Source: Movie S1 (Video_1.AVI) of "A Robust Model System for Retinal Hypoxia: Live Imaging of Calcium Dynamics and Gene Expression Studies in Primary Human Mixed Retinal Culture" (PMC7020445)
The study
The authors culture dissociated cells from human donor retinas, containing neurons, astrocytes, Müller glia and microglia together, and compare calcium signals and gene and protein expression with and without chemical hypoxia (150 µM CoCl2, 24 h, serum-free medium).

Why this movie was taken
It records cytosolic calcium in the control culture, deprived of serum but not given CoCl2. Cells were loaded with the calcium dye Fluo-4 (green, brighter when calcium rises) and filmed at 37°C in a single-panel fluorescence view on an EVOS microscope, 20X, one frame every 10 s for 600 s. No marker in the movie distinguishes the cell types. The analysis included a photobleaching correction; whether it was applied to this movie is not stated. Scale bar 200 µm.

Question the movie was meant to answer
How does cytosolic calcium behave over time in individual cells of the unstressed culture, and does it differ between cells?

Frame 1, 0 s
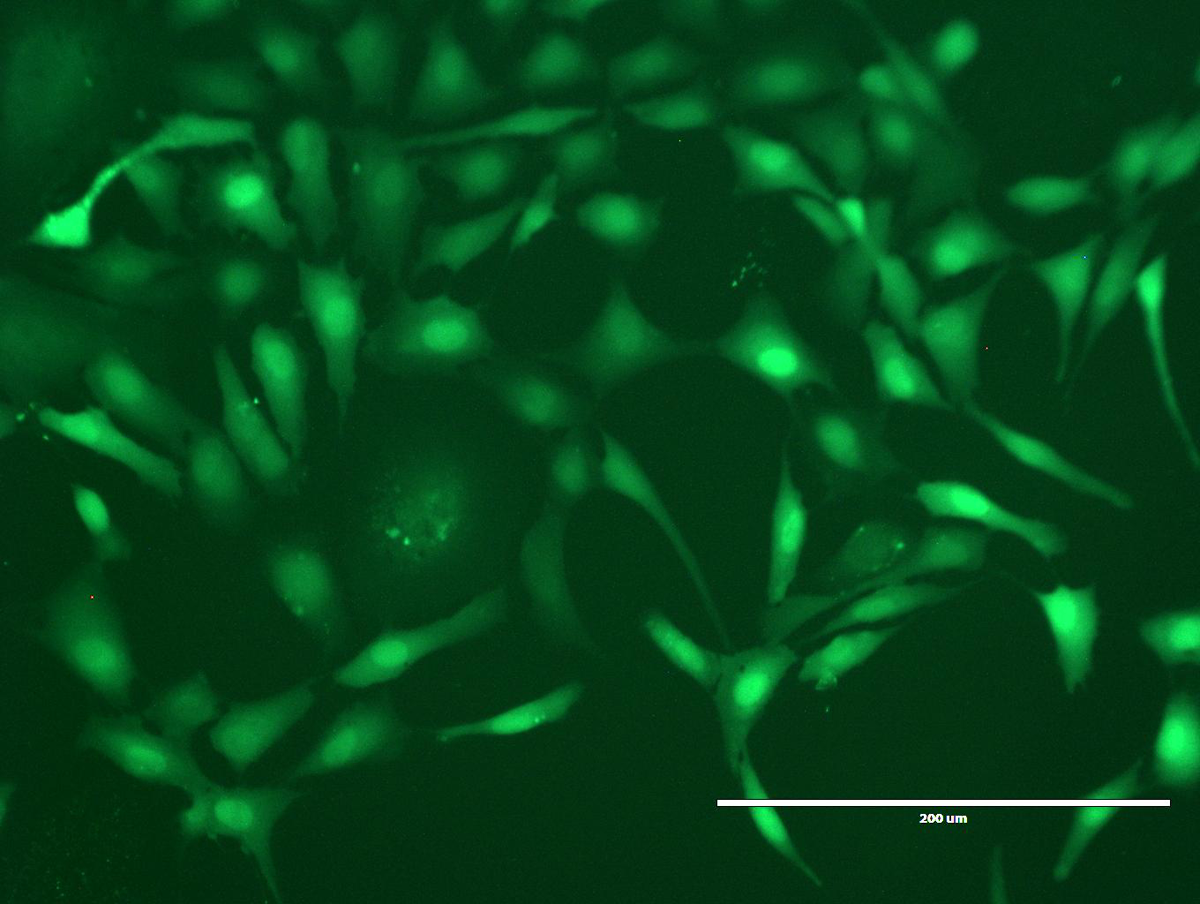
Cells from human donor retina, which should include neurons, astrocytes, Müller glia and microglia, are growing here as a sparse, partly connected sheet. Spindle-shaped, polygonal and broad flat cells lie side by side, some touching through tapered processes, but shape alone cannot identify them in culture. Resting cells generally keep cytosolic calcium near 100 nM by pumping it out or into the endoplasmic reticulum. In neurons, voltage-gated channels and glutamate receptors let it in; in glia, ATP and other transmitters release it from stores through IP3, often as rises lasting tens of seconds that can spread to neighbours. Sampling every 10 s suits those slow signals but would miss brief neuronal spikes. The test is whether serum-deprived cells without CoCl2 hold calcium steady or fluctuate, and whether they do so together.

Most cells retain Fluo-4, so their membranes are probably intact. Their signals differ widely: one elongated cell is brightest at its triangular end, while large flat cells are faint. Because Fluo-4 is not ratiometric, this could reflect calcium, dye loading or thickness; the bright nuclear regions probably owe much to thickness and nuclear dye. Puncta in one flat cell may be dye trapped in organelles or lipofuscin. One frame cannot show who is active.

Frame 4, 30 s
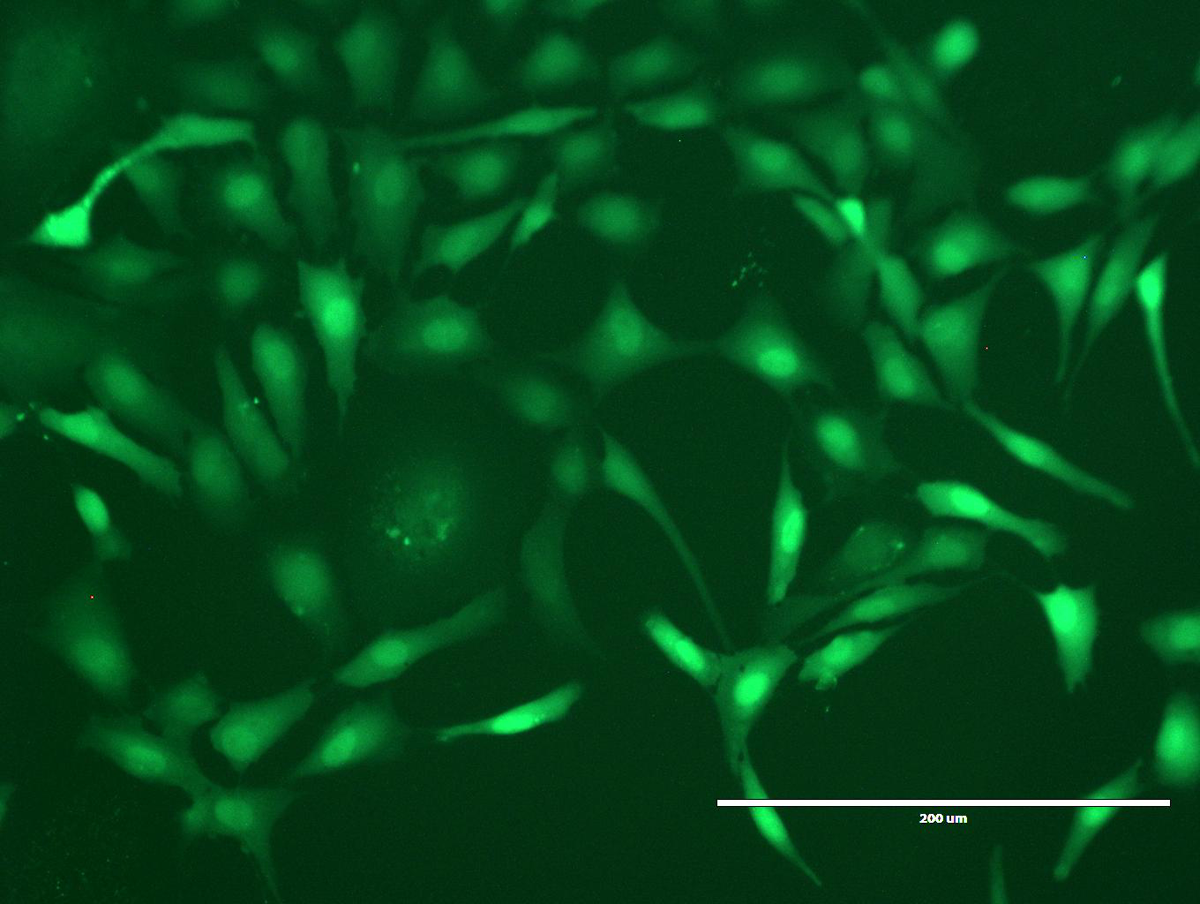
Many cells are changing cytosolic calcium at once, in opposite directions, so this culture is active without added CoCl2. Of 62 cells sampled, 22 brighten and 20 dim by more than 10% within 30 s. About two-fifths rise in the first 10 s alone, so a shared cue such as the start of illumination is possible, although the responses then diverge. The cell with the very bright nucleus beside the long bright-tipped cell loses most of its excess Fluo-4 signal by 20 s, and an oval cell bordering the gap dims more gradually. Both probably began the movie late in a calcium rise, with pumps now returning the ion to the endoplasmic reticulum or outside.

Meanwhile, a lower spindle cell brightens within 10 s and stays high, near the detector's limit, while the star-shaped cell climbs more slowly, mostly after 10 s. A small flat cell with perinuclear puncta, above the branched cluster, gives a pulse at 20 s that is already subsiding by 30 s. Opposite changes without shape change argue against bleaching or focus drift, and no wave crosses the sheet. Store release through IP3 would fit, but entry through membrane channels is also possible.

The first cell's rapid fall shows that its nuclear brightness was partly calcium, not only thickness or dye.

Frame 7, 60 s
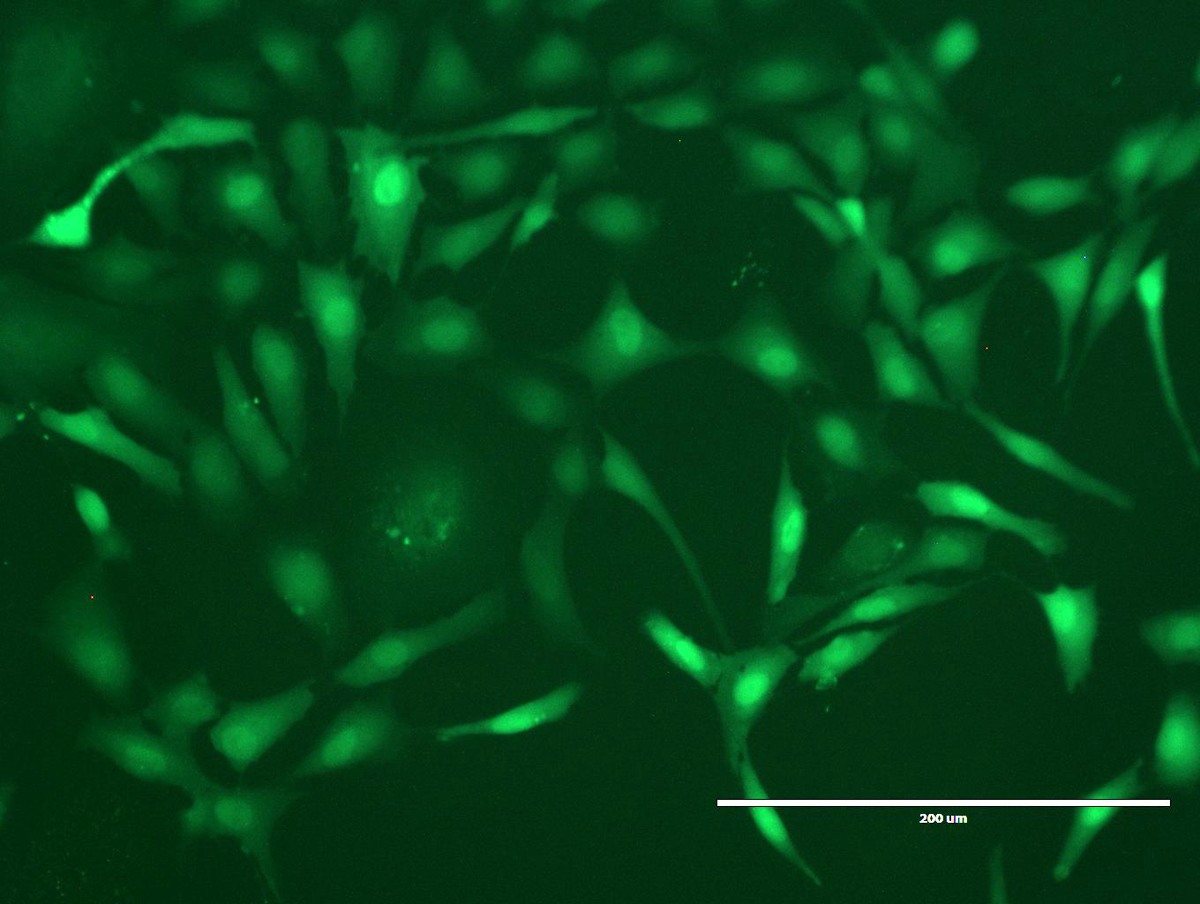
One broad, jagged-edged cell near the end of the long bright-tipped cell now launches the largest cytosolic calcium rise so far. Its Fluo-4 signal creeps up through 50 s, then nearly doubles across the whole cell body by 60 s, to about three times its starting level over the nucleus. A slow climb followed by a steep one would fit store release that feeds on itself, with calcium sensitising IP3 receptors until many open together, although membrane entry remains possible. Calcium can pass through nuclear pores, and the thicker nuclear region adds signal, so the bright nucleus does not mark the origin. At 10 s per frame, any wave inside the cell is missed.

This cell was dim before, so its faintness reflected low calcium rather than poor dye loading. Its close neighbours show no matching rise, so any coupling has not carried the signal onward. Elsewhere a spindle beside the short cell of the branched cluster gives its own pulse at 40–50 s, up by about 40%, and is falling again by 60 s. The star-shaped cell keeps climbing steadily, to about 1.7 times its starting signal. Many other cells continue to lose signal: by 60 s a third are more than 20% below their start, probably through clearance after earlier rises.

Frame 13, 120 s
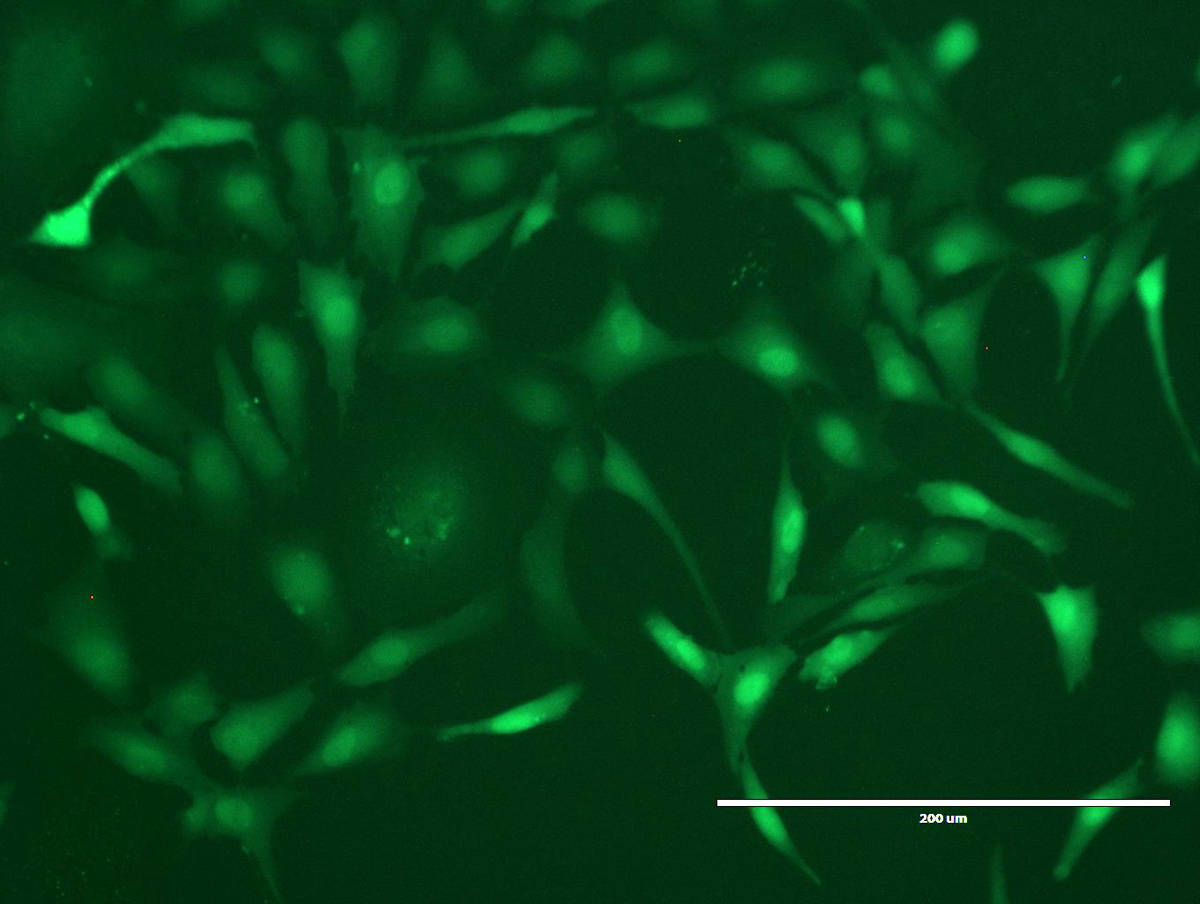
The jagged-edged cell does not simply clear its calcium but releases it again and again. Its Fluo-4 signal drops by about half of its excess at 70 s, recovers at 80 s, falls almost to its starting level at 90 s, and rises a third time at 100 s before easing; at 120 s a good part of the excess remains. Three peaks about 20 s apart, each lower than the last, look like a short, damped burst. Repeated IP3-receptor opening, with pumps removing calcium between releases and stores refilling only partly, would fit. Peaks every second frame lie at the sampling limit, so the true rhythm could be faster.

The star-shaped cell peaks at about 80 s and then turns down, losing more than half of its rise by 120 s. The spindle beside the short cell of the branched cluster gives a second pulse at 90 s and falls quiet, while the broad cell between the jagged-edged and star-shaped cells drops by over a quarter between 100 and 120 s. The elongated cell beside the jagged-edged one brightens modestly at 110–120 s; gap-junction coupling, released ATP or independent activity could explain it. Most cells also share a decline of roughly a tenth, through clearance, bleaching or both. These events overlap but form no travelling wave.

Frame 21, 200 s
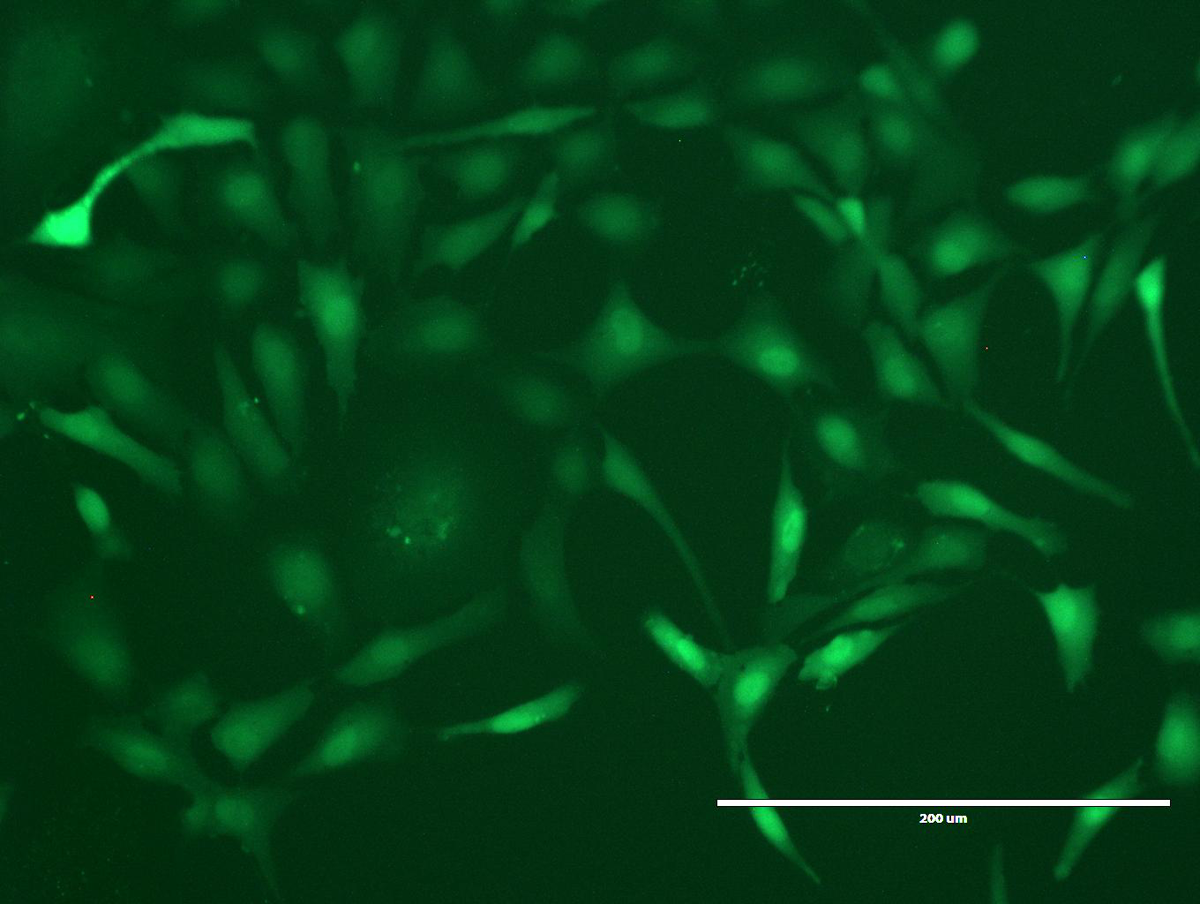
The jagged-edged cell ends its burst: its Fluo-4 signal falls steeply at 130 and 140 s, sinks below its starting level by 150 s and stays flat through 200 s. Pumps have probably brought cytosolic calcium back near rest while the release channels stay closed, perhaps because the stores are depleted or the stimulus has faded. The star-shaped cell also finishes its long rise, returning to its starting level by about 160 s, so its activity was a single slow transient lasting over two minutes; it then recovers slightly by 190–200 s.

Other cells are still starting events. The small flat cell with perinuclear puncta flashes at 130 s and again at 170 s, each time up by about 40–50% across nucleus and cytoplasm for one or two frames. Its neighbours do not brighten with it, so changing illumination cannot be the cause. The rod-shaped cell attached to the branched cluster swells in signal to a peak near 150 s. The broad cell between the jagged-edged and star-shaped cells rises slightly at 140–150 s, then falls by over a third by 180 s.

Brief flashes, a burst and a slow transient within one field suggest that each cell runs its own balance of release and pumping.

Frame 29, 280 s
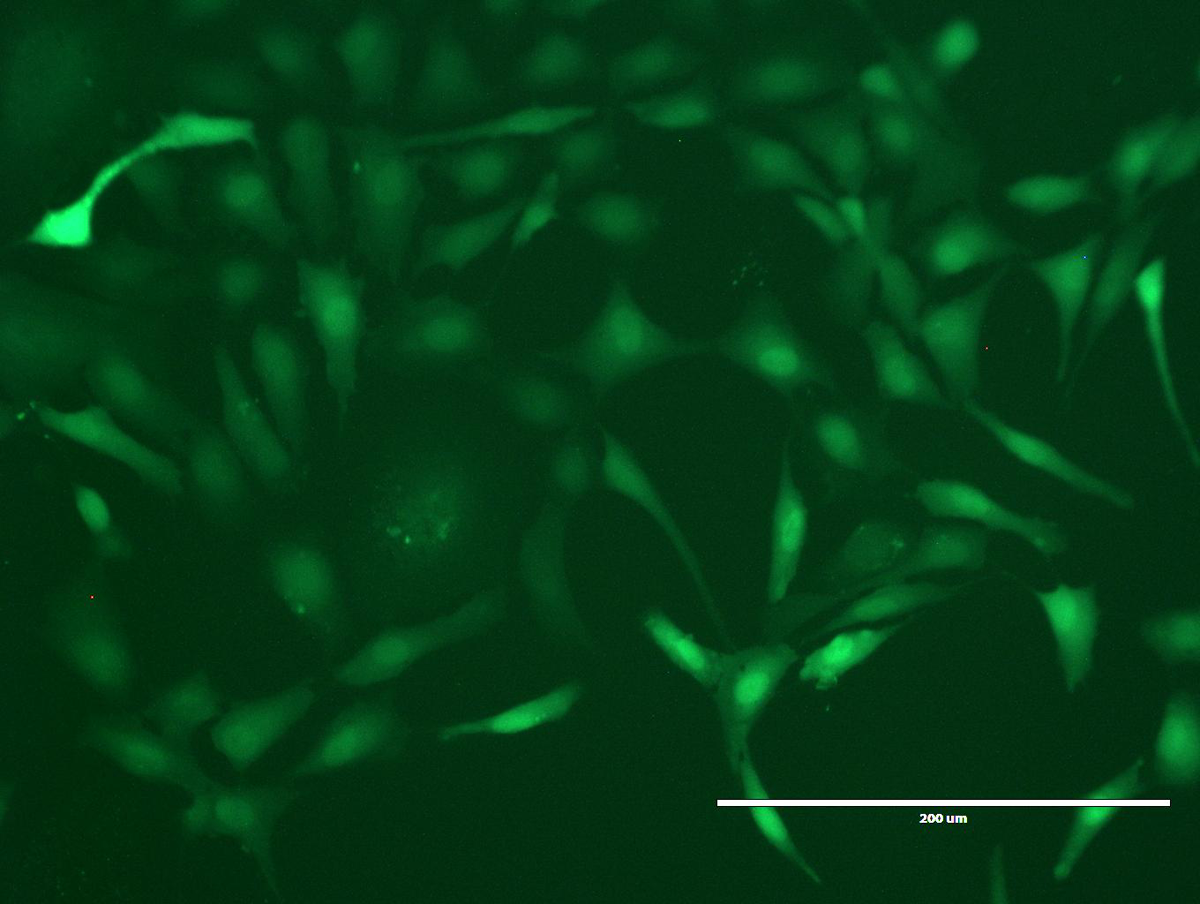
The slender spindle cell just above the branched cluster fires a distinct calcium transient. Its Fluo-4 signal lies on a raised, slowly sinking plateau until 230 s, jumps by at least a quarter at 240 s, then falls over about 40 s to a level a fifth below the old plateau. A surge that ends the plateau would fit a last release or entry of calcium followed by channel closure, leaving the pumps ahead; the dye cannot tell store from membrane sources. Most cells lose only about a tenth of their signal over these 80 s, so bleaching cannot explain the drop.

The broad cell between the jagged-edged and star-shaped cells gives a small rise at 220 s and a clearer one that peaks at 270 s and is already falling by 280 s. Its earlier fall was therefore not a shutdown, and the repeats suggest a slow, irregular oscillation. The small flat cell with perinuclear puncta pulses again at 210 and 280 s. A small wedge-shaped cell in the crowded cluster dims more gradually, perhaps through slow clearance with some bleaching.

The jagged-edged cell makes no new surge, and these events do not coincide or travel, which still favours cell-by-cell control.

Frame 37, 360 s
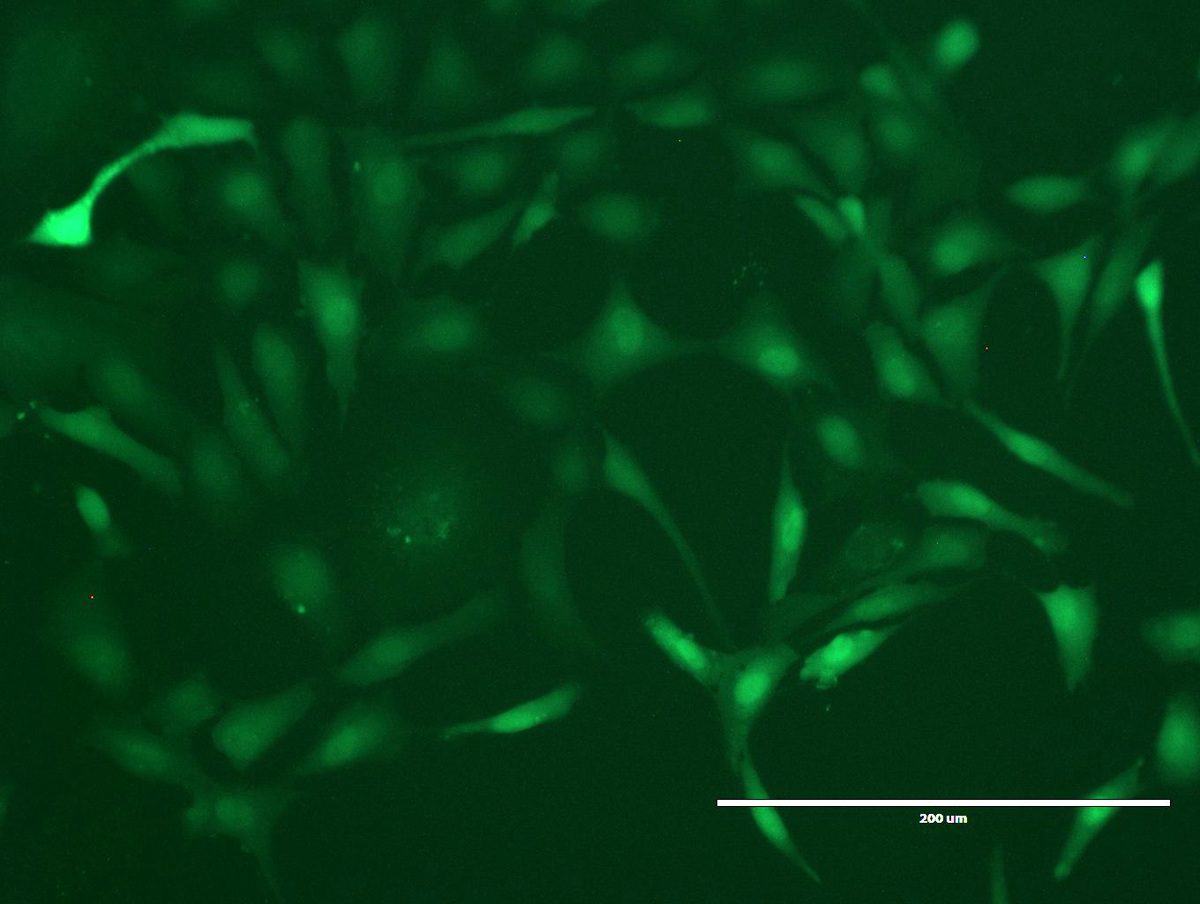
Activity is weaker but has not stopped. The broad cell between the jagged-edged and star-shaped cells loses its last rise by 290 s, then makes another: its Fluo-4 signal climbs from about 310 s to a peak at 340 s, up by nearly a third, and is falling again by 360 s. With its rises at 220 and 270 s, this makes a repeating but irregular oscillator with 50–70 s between peaks, which would fit stores that refill between releases. The wedge-shaped cell in the crowded cluster stops dimming and also rises, by about a fifth, to a plateau at 320–340 s, so its earlier fading was not only bleaching.

The small flat cell with perinuclear puncta keeps pulsing, weakly near 320 s and again at 350 s, on a falling baseline; its puncta stay visible, perhaps marking dye trapped in organelles. The star-shaped cell rises slightly at 350–360 s. The short cell in the branched cluster reaches its highest signal at 310 s and then dips, whereas most cells go on losing signal slowly.

The jagged-edged and slender spindle cells stay low. Several cells are still releasing or admitting calcium, but their peaks fall at different times, so there is no sign of a shared rhythm.

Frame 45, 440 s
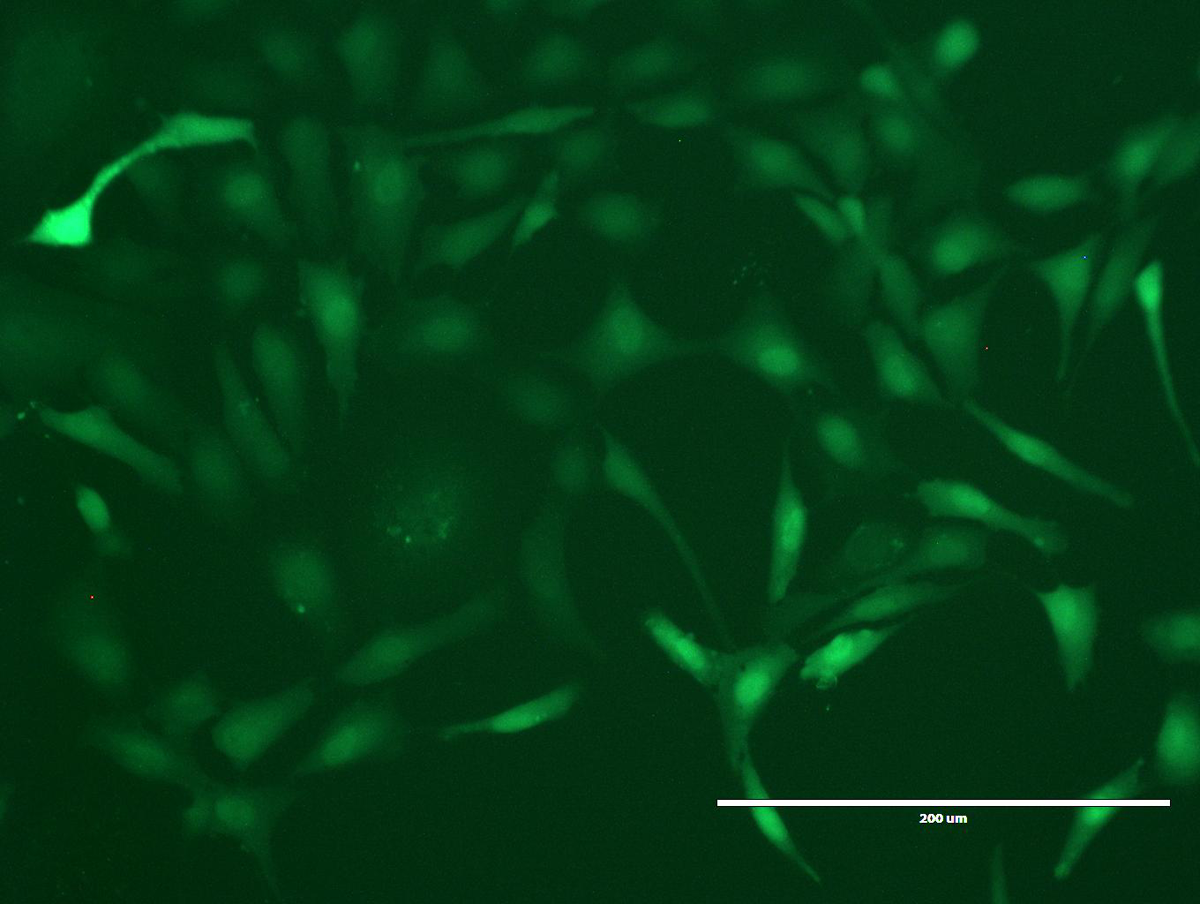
Calcium signals shrink further, with falls more common than rises. The star-shaped cell drops from its small rise at 360–370 s, losing about a fifth of its Fluo-4 signal by 400 s, and the broad cell beside it sinks back by 370 s before a faint new rise at 430 s, some 90 s after its last peak. That spacing is longer than its earlier ones, as if its stores now took longer to recharge, though so few small peaks cannot prove slowing. The wedge-shaped cell also loses its recent rise.

The tail-like cell of the branched cluster moves the other way, brightening by about a sixth to 440 s, and the short cell of that cluster rises briefly at 390–400 s. The small flat cell with perinuclear puncta gives at most a faint pulse at 430 s. Its nucleus shows no lasting change relative to the cytoplasm, so earlier pulses appear to have left no sustained shift in nuclear calcium.

The jagged-edged and slender spindle cells remain low and nearly flat. Most cells now lose less than a tenth of their signal in 80 s, a slow shared decline that bleaching or dye leak could produce, while the few changes above remain private to single cells.

